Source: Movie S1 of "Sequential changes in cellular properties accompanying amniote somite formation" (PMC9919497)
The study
The authors use scanning electron microscopy, antibody staining and confocal microscopy to study cell shape and cell polarity in the pre-somitic mesoderm (PSM), the tissue from which somites form, and in new somites of chick embryos.

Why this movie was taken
The other data come from fixed embryos, so position along the PSM had to be related to real developmental time. Cells just entering the caudal PSM were labelled with the fluorescent dye DiI (taken to be the red signal) and the living embryo was followed by time-lapse video microscopy. The grey image appears to be transmitted light. There is one panel and no treatment is mentioned. The text gives 34 h 10 min of somite formation for embryo 1; the frame interval is not stated, and no clock or scale bar is visible in the frames supplied.

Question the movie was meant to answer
Where do the labelled cells go over time relative to the forming somites, and at what rate?

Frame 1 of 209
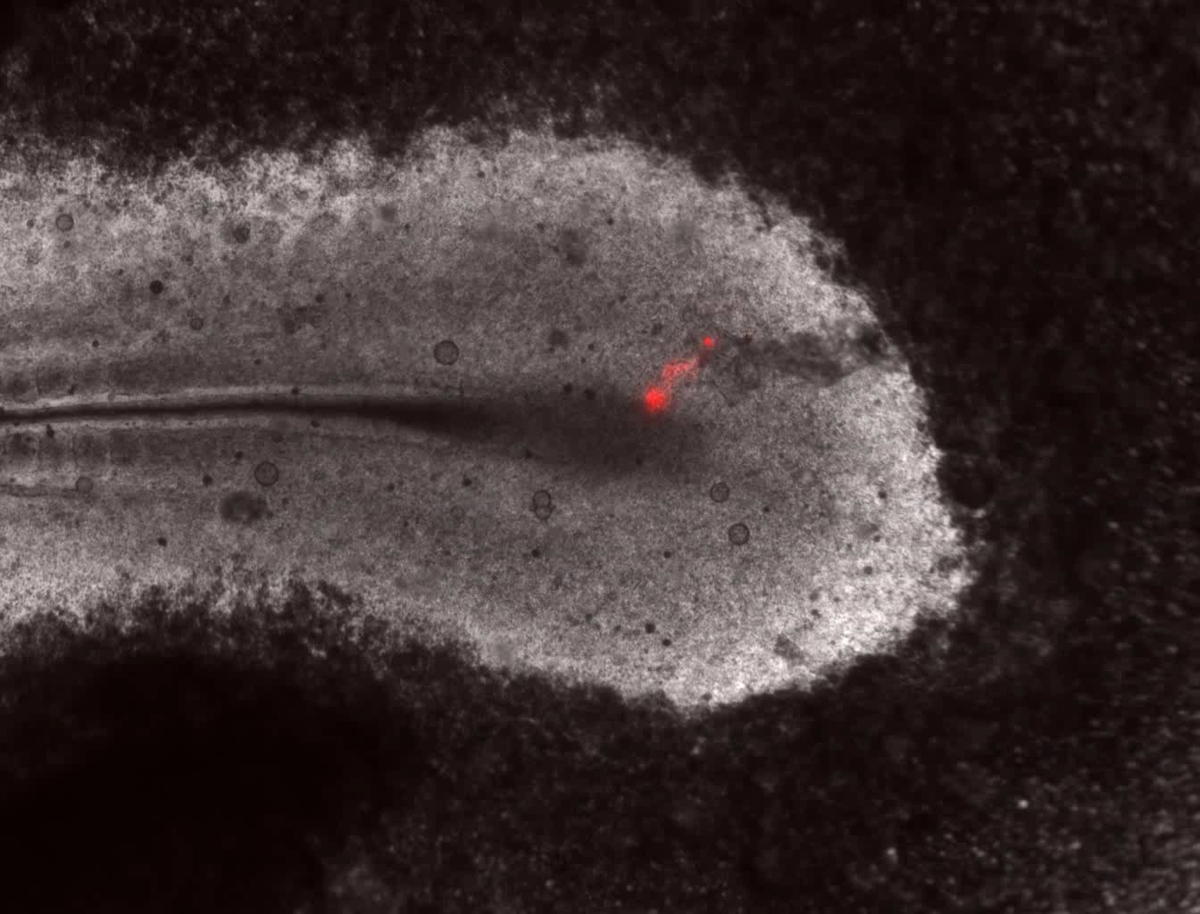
The caudal half of a living chick embryo is laying down its trunk, making tissue at the tail end while segmenting it further forward. In chick, cells leave the primitive streak and node region, enter the caudal PSM on each side of the midline, and end up progressively more rostral in it as new cells join behind and the axis elongates. At the rostral end, a clock of oscillating gene expression and falling FGF/Wnt signalling set where mesenchymal cells become an epithelial somite, roughly every 90 minutes. DiI sits in cell membranes and passes to daughters, so it reports where a cohort goes, not what its cells become.

Here the first somites in view are faint blocks flanking the neural axis at the rostral edge, clearest on one side; the tissue caudal to them shows no boundaries and includes the PSM. The dense midline broadens caudally into a thick, light-blocking mass, probably the node and streak remnant. The DiI-labelled cells lie beside it, as one compact cluster with a thin trail running caudolaterally, far from any somite. That fits cells just entering the PSM, though the trail could be dye left during injection. The translucent area pellucida surrounds the axis, bordered by yolk-rich, opaque area opaca. Movement and rate cannot be judged yet.

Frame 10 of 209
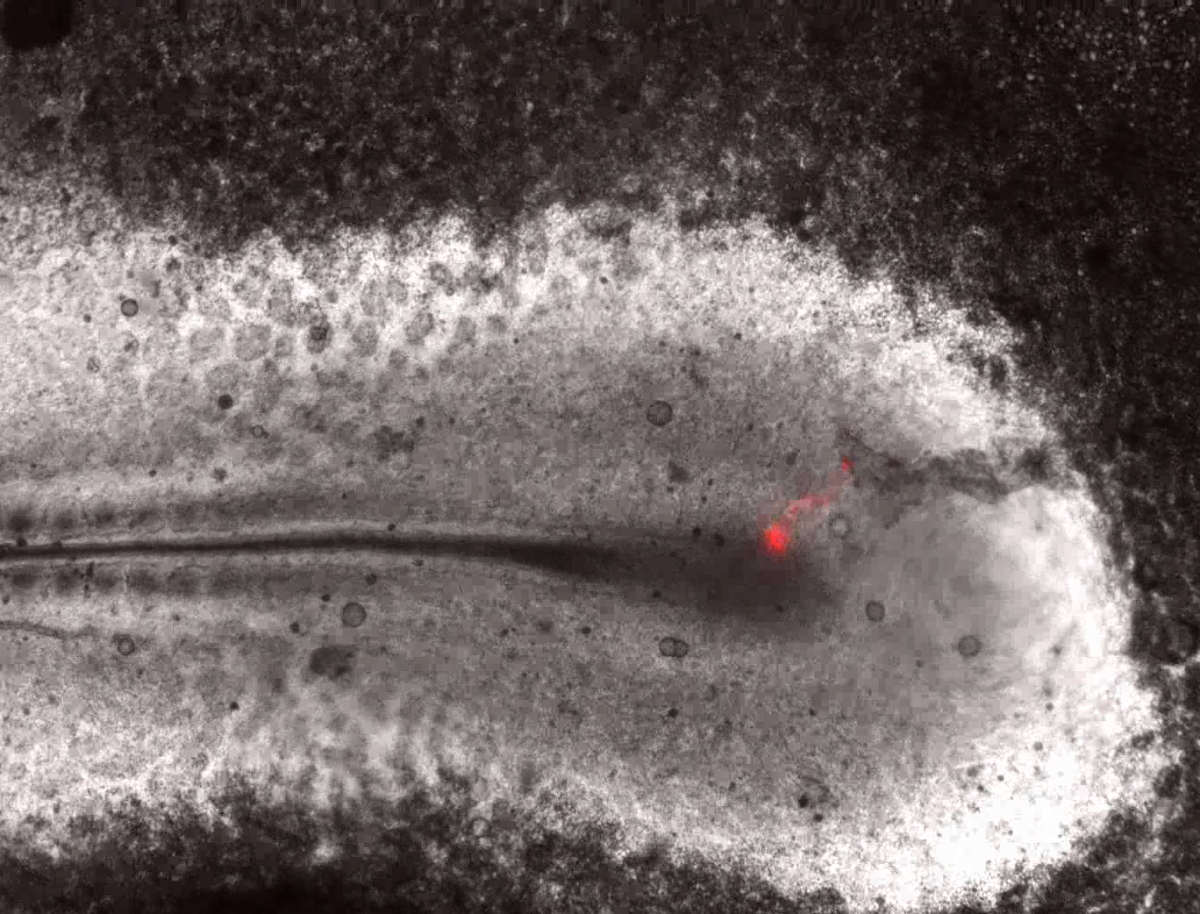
The trunk is elongating while the surrounding area pellucida spreads, and the DiI cohort is being carried caudally within that growth. The whole embryo drifted, so only relative positions count. The labelled cells now lie farther from the rostral somite level, yet the cluster still sits beside the caudal end of the dense midline mass. They have therefore not visibly advanced up the PSM. The trail has lengthened but keeps its course, which fits stretching of the tissue around it better than cells migrating individually.

Somites now appear as repeated blocks on both sides of the axis, but the drift brought more trunk into view, so I would not count new ones. The pellucida border has opened outward, and its rostrolateral margin has become a coarse mesh around rounded islands, possibly the early vascular plexus or thinning yolky endoderm. Caudal to the midline mass, a smooth patch has replaced the granular texture beside the dark, wrinkled strip; this may be a retracting surface layer, perhaps injury from labelling.

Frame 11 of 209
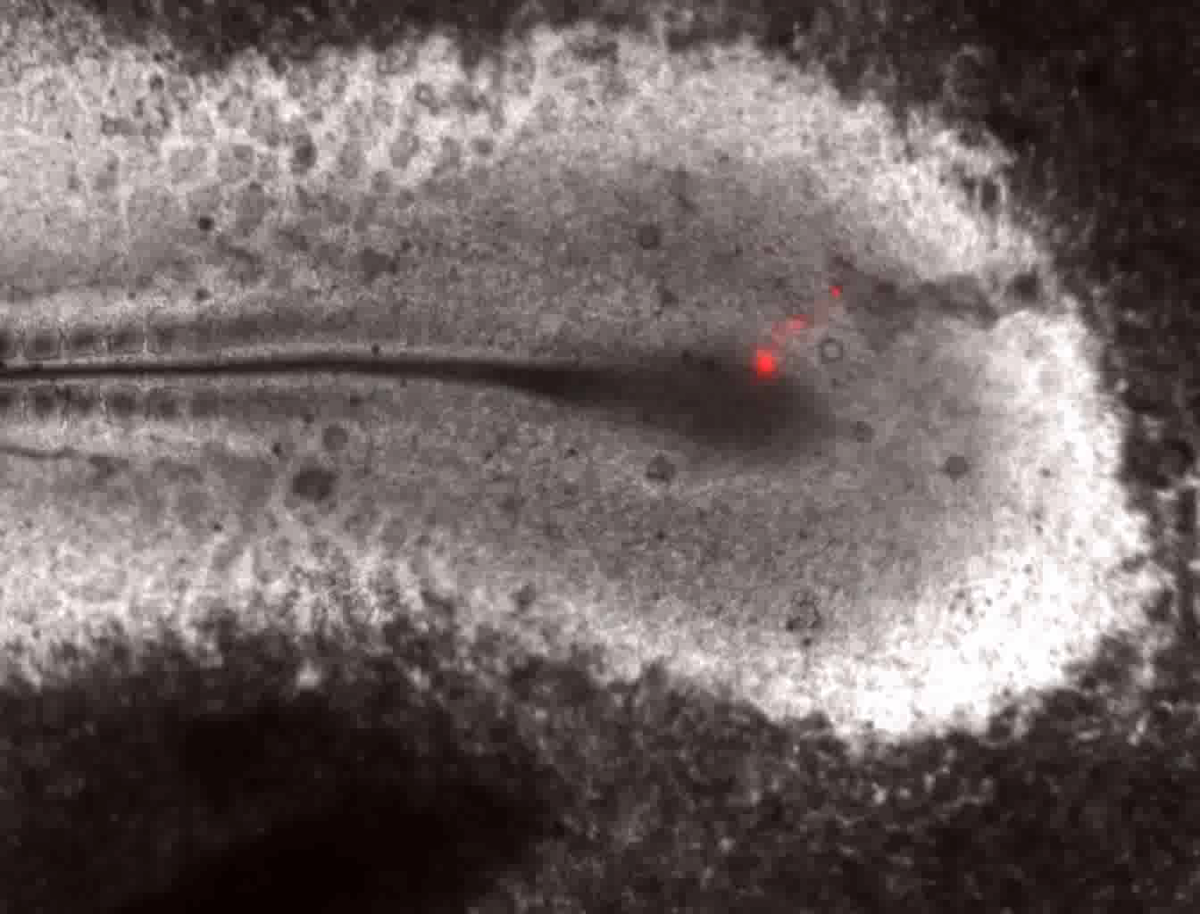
The DiI cohort kept its place beside the node and streak region over this single interval: the cluster, its trail and the caudal end of the midline mass moved together as the field was repositioned. The trunk rostral to them still stretched a little, carrying the somites about a fifth of a block length away from the cohort, as expected of an axis that lengthens steadily. The trail looks more broken up, but its ends keep their spacing; the change in focus explains this better than cells dispersing.

That refocusing makes the segmentation legible. Paired somites now show distinct clefts on both sides of the neural axis, and the blocks fade caudally into unsegmented PSM. These boundaries probably already existed. The last cleft seen on both sides lies about 14 or 15 somite lengths rostral of the cohort, and a fainter one, visible opposite the label, lies one block nearer. That is a useful starting point: the chick PSM is known to hold about a dozen prospective somites.

The smooth caudal patch has regained its granular texture, so my earlier suggestion of a retracting surface layer is weakened; it was probably a focal effect, although the wrinkled strip persists.

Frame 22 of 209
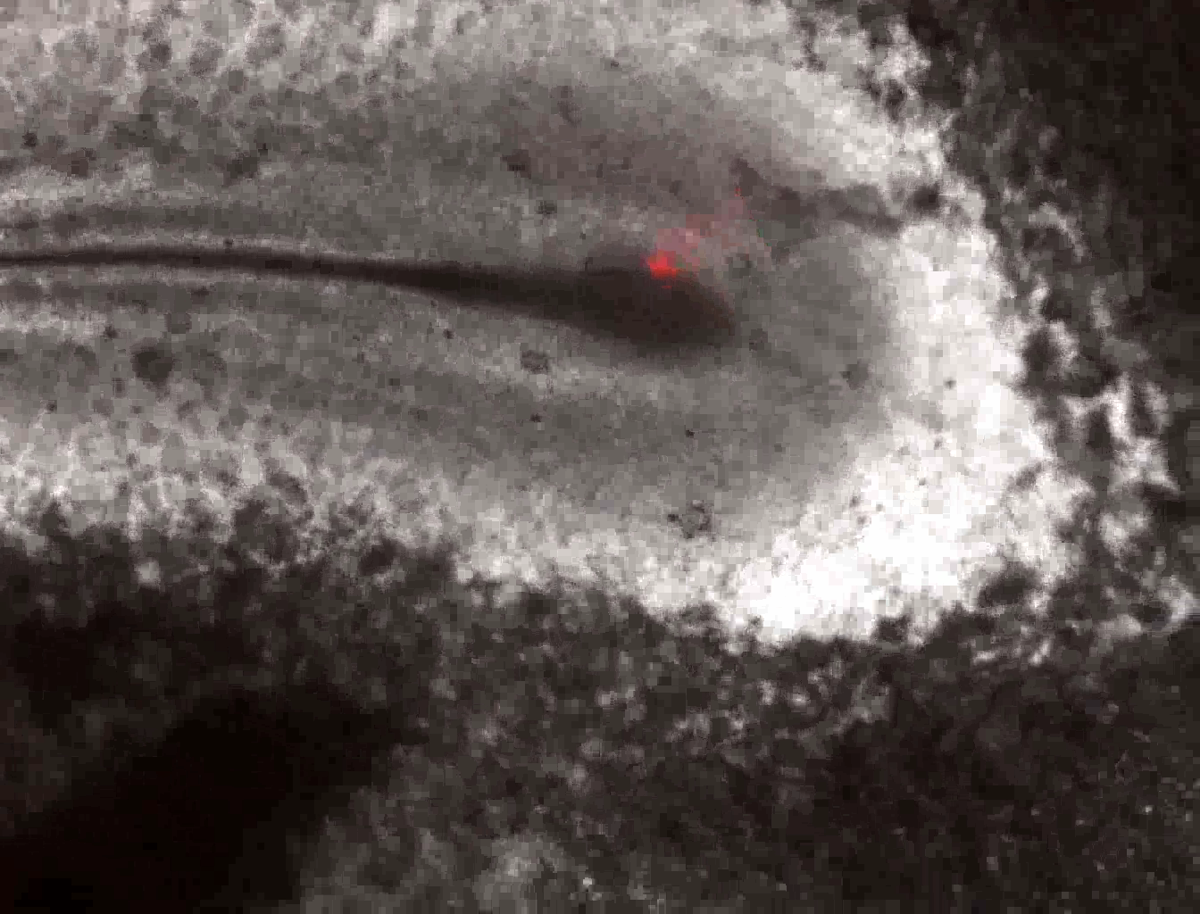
The embryo is still lengthening its axis, and the DiI cluster travels caudally largely with the node and streak region. It stays beside the caudal part of the midline mass, although the mass's tip now reaches a little farther beyond it, while the last somites and landmarks lateral to the trunk lie a tenth or more farther rostral of it than before. That fits regression of the node region past more stationary tissue, or stretching of the tissue between. Most labelled cells have therefore probably moved caudally with the growing end so far, and any lag behind it is still small.

The trail has gradually faded and widened into a diffuse patch, its distal spot nearly lost. Mesodermal cells spreading apart could do this, but so could softer focus and compression.

The midline mass has a sharper caudal outline, perhaps early compaction toward a tail bud. Caudally, the inner area opaca is opening into dark clumps separated by clear gaps, possibly blood islands or thinning yolky tissue. The last somites sit blurred at the edge of view, so segmentation cannot be timed here.

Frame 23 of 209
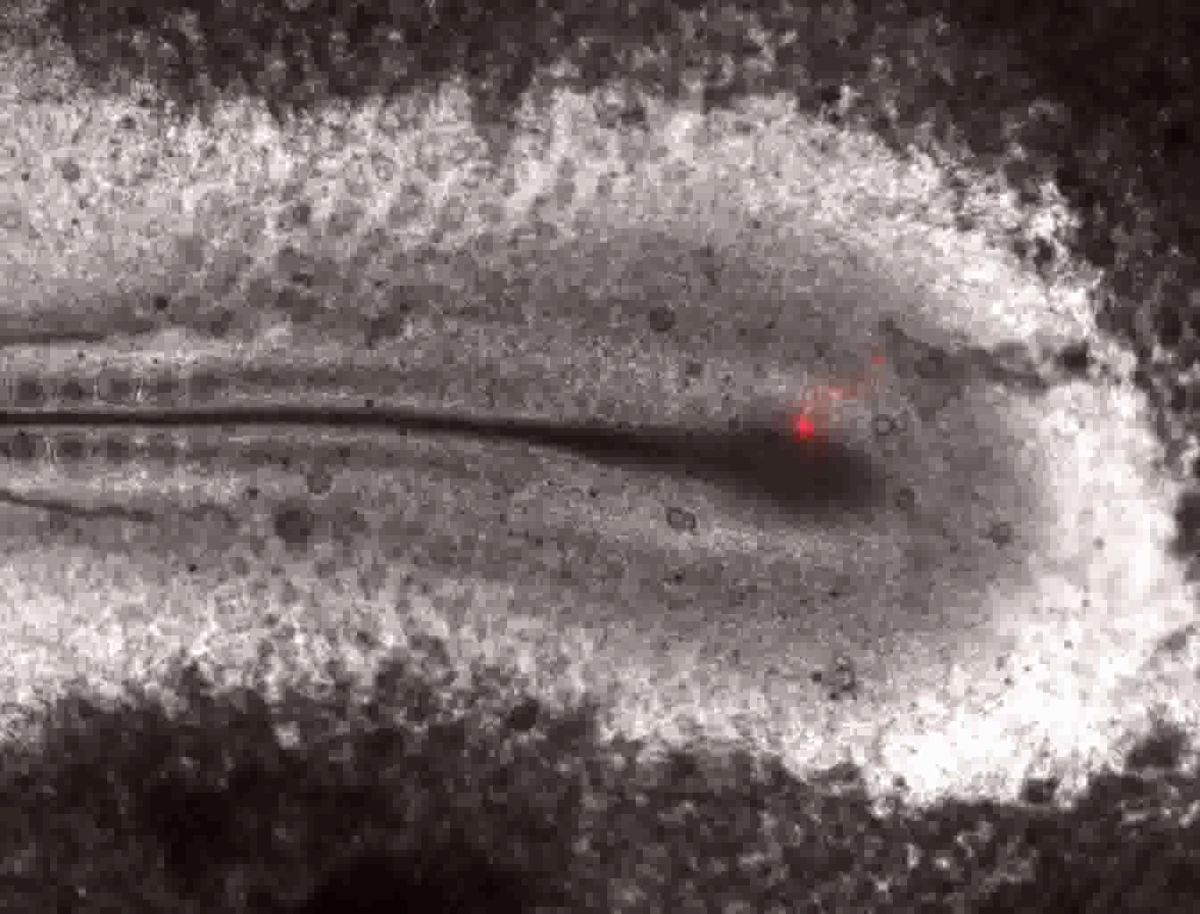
The embryo did not visibly advance over this single interval. The DiI cluster, the caudal end of the midline mass and the wrinkled strip shifted together as the field was repositioned, so the labelled cells still sit beside the node and streak region.

Refocusing separates the trail into discrete spots again, with its distal spot back. The fading and widening I described was therefore mostly focal blur, not mesoderm cells dispersing. The mass also has a softer caudal edge, which weakens my suggestion of early compaction.

With paired somites back in view, the boundary that was faint at frame 11 is clear on both sides of the axis, and a weaker one lies beyond it. The cohort is about 13 somite lengths behind the clear one, down from 14 or 15. If the stated 34 h spans the whole movie, about 10 min per frame, one completed pair and another starting in 2 h fits chick's known 90-minute rhythm. The paraxial mesoderm between a followed cleft and the cohort lengthened by about a seventh over that time, but the somites lengthened with it, so the distance counted in blocks fell by only about one boundary.

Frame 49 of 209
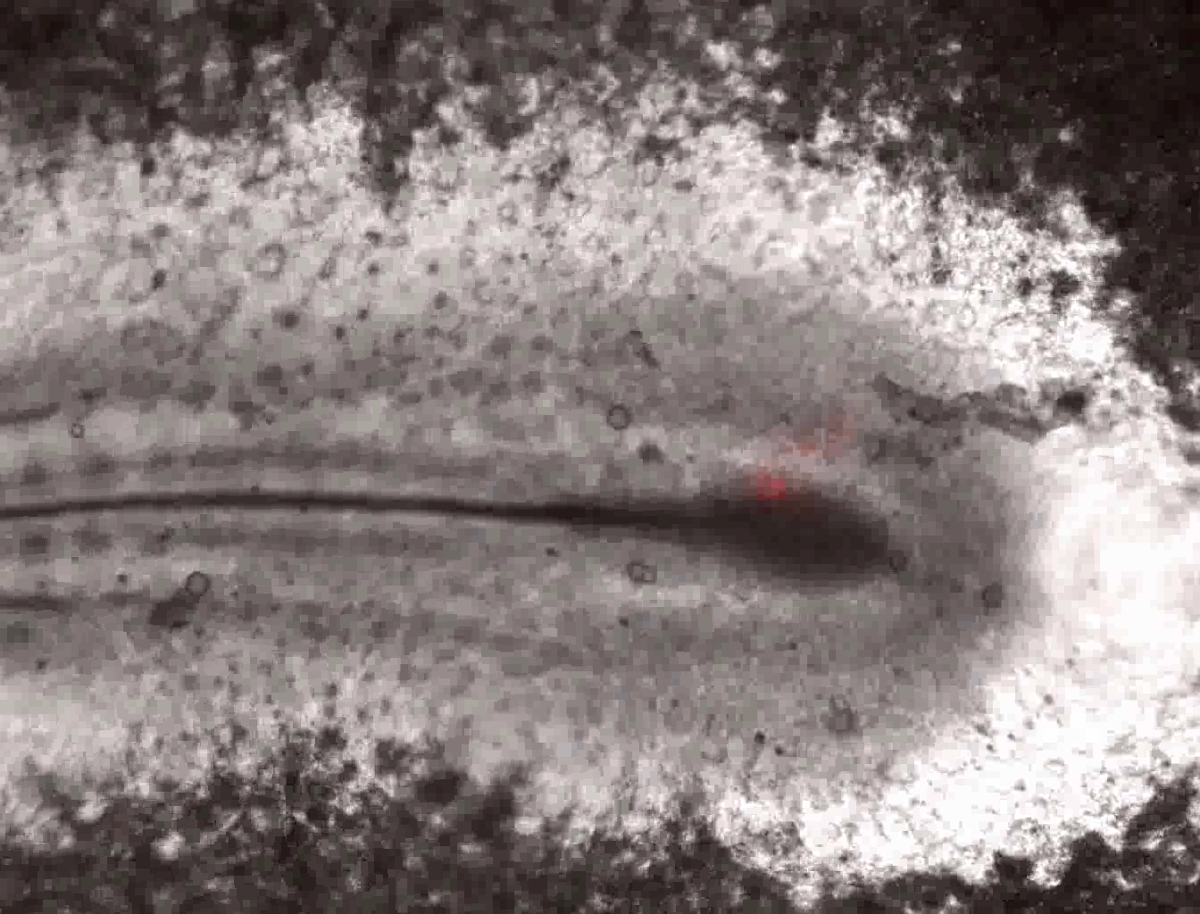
The DiI cohort is clearly falling behind the growing tail end, so labelled cells are being left in the caudal PSM. The cluster still lies against the side of the midline mass, but the mass's caudal tip has drawn away steadily, and their separation is now roughly two thirds larger. The cells therefore no longer keep pace with the node and streak region. Continued caudal movement of the progenitor region would leave them relatively rostral, with no need for active migration toward the somites, although some of the gap could come from the mass itself changing shape.

Segmentation advanced too. Two more boundaries have sharpened on both sides of the axis, and a third is faintly visible behind them, so the last clear one is about 11 somite lengths rostral of the cohort. At the inferred 10 min per frame, two to three pairs in about 4 h is close to the 90-minute rhythm. Lateral trunk landmarks and the followed clefts also lie farther rostral of the cohort, as continued elongation would produce.

The mass now has a persistently rounder, sharper outline, reviving early tail-bud compaction as a possibility. The dimmer, blurrier label is probably optical or bleaching, not evidence of cell loss.

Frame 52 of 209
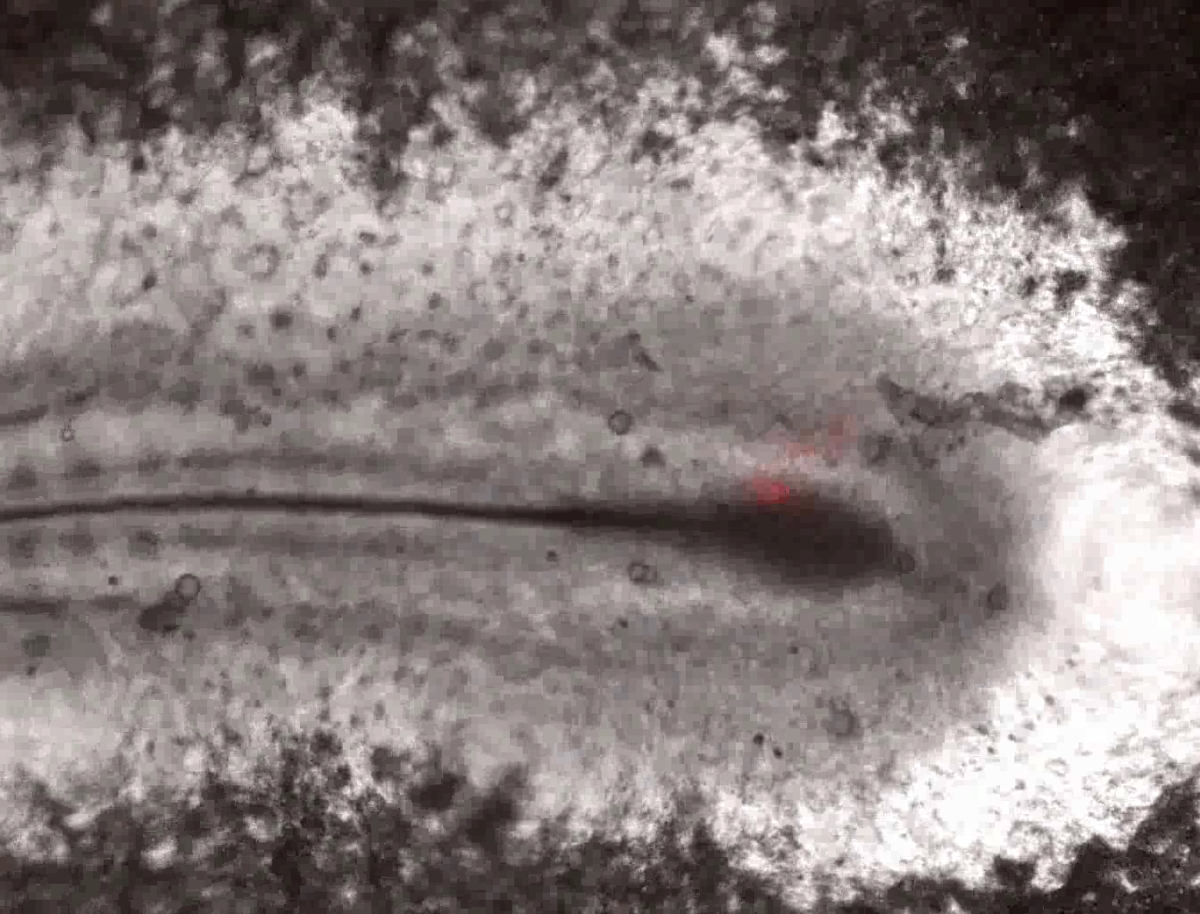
The trunk keeps lengthening by stretching. Landmarks beside the segmented trunk slid slightly rostrally, those level with the DiI cohort barely moved, and the tip of the midline mass, with a particle beside it, edged caudally. A whole-field shift would move everything the same way, so this graded movement supports real elongation. The cohort's gap to the tip grew by only a few percent, which agrees with the labelled cells being left in the caudal PSM but is too little to set a rate.

Slightly sharper focus brings the somites back, with three blocks distinct on one side of the axis. The last boundary lies roughly 10 or 11 somite lengths rostral of the cohort, at the place where I saw a faint one in the previous frame shown, so the segmentation front has moved closer to these cells since frame 23, when the count was about 13. It was already forming, so I cannot say that a new boundary began in this interval.

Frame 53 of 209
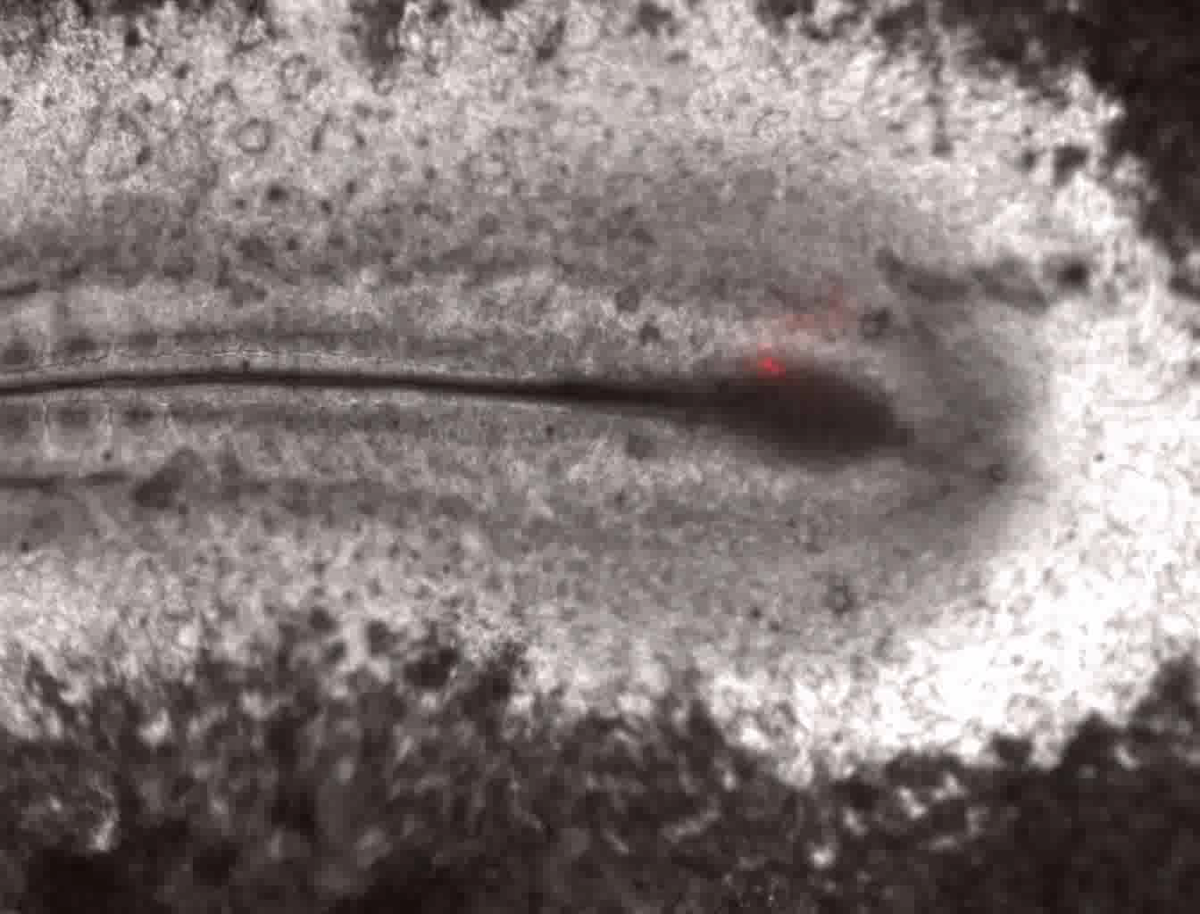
The axis and the DiI cohort did not measurably advance over this interval. The somites, the cluster and landmarks around the tail end all shifted sideways together as the field was moved, and their spacing along the axis held, so I would read neither new cell displacement nor a rate from it.

A change of focus makes the segmented paraxial mesoderm much clearer. Thin clefts separate the most caudal somites on both sides of the neural axis. The third block is less sharply bounded behind, which suggests it is the youngest somite or still forming, while the PSM beyond it is undivided. The cohort lies about 10 block lengths caudal to it, strengthening the 10 or 11 estimate and the view that the segmentation front has moved closer since frame 23.

The cluster sharpened along with the somites, fitting a position within the mesoderm. The wrinkled strip blurred instead, so it probably lies at another depth, perhaps in a surface layer.

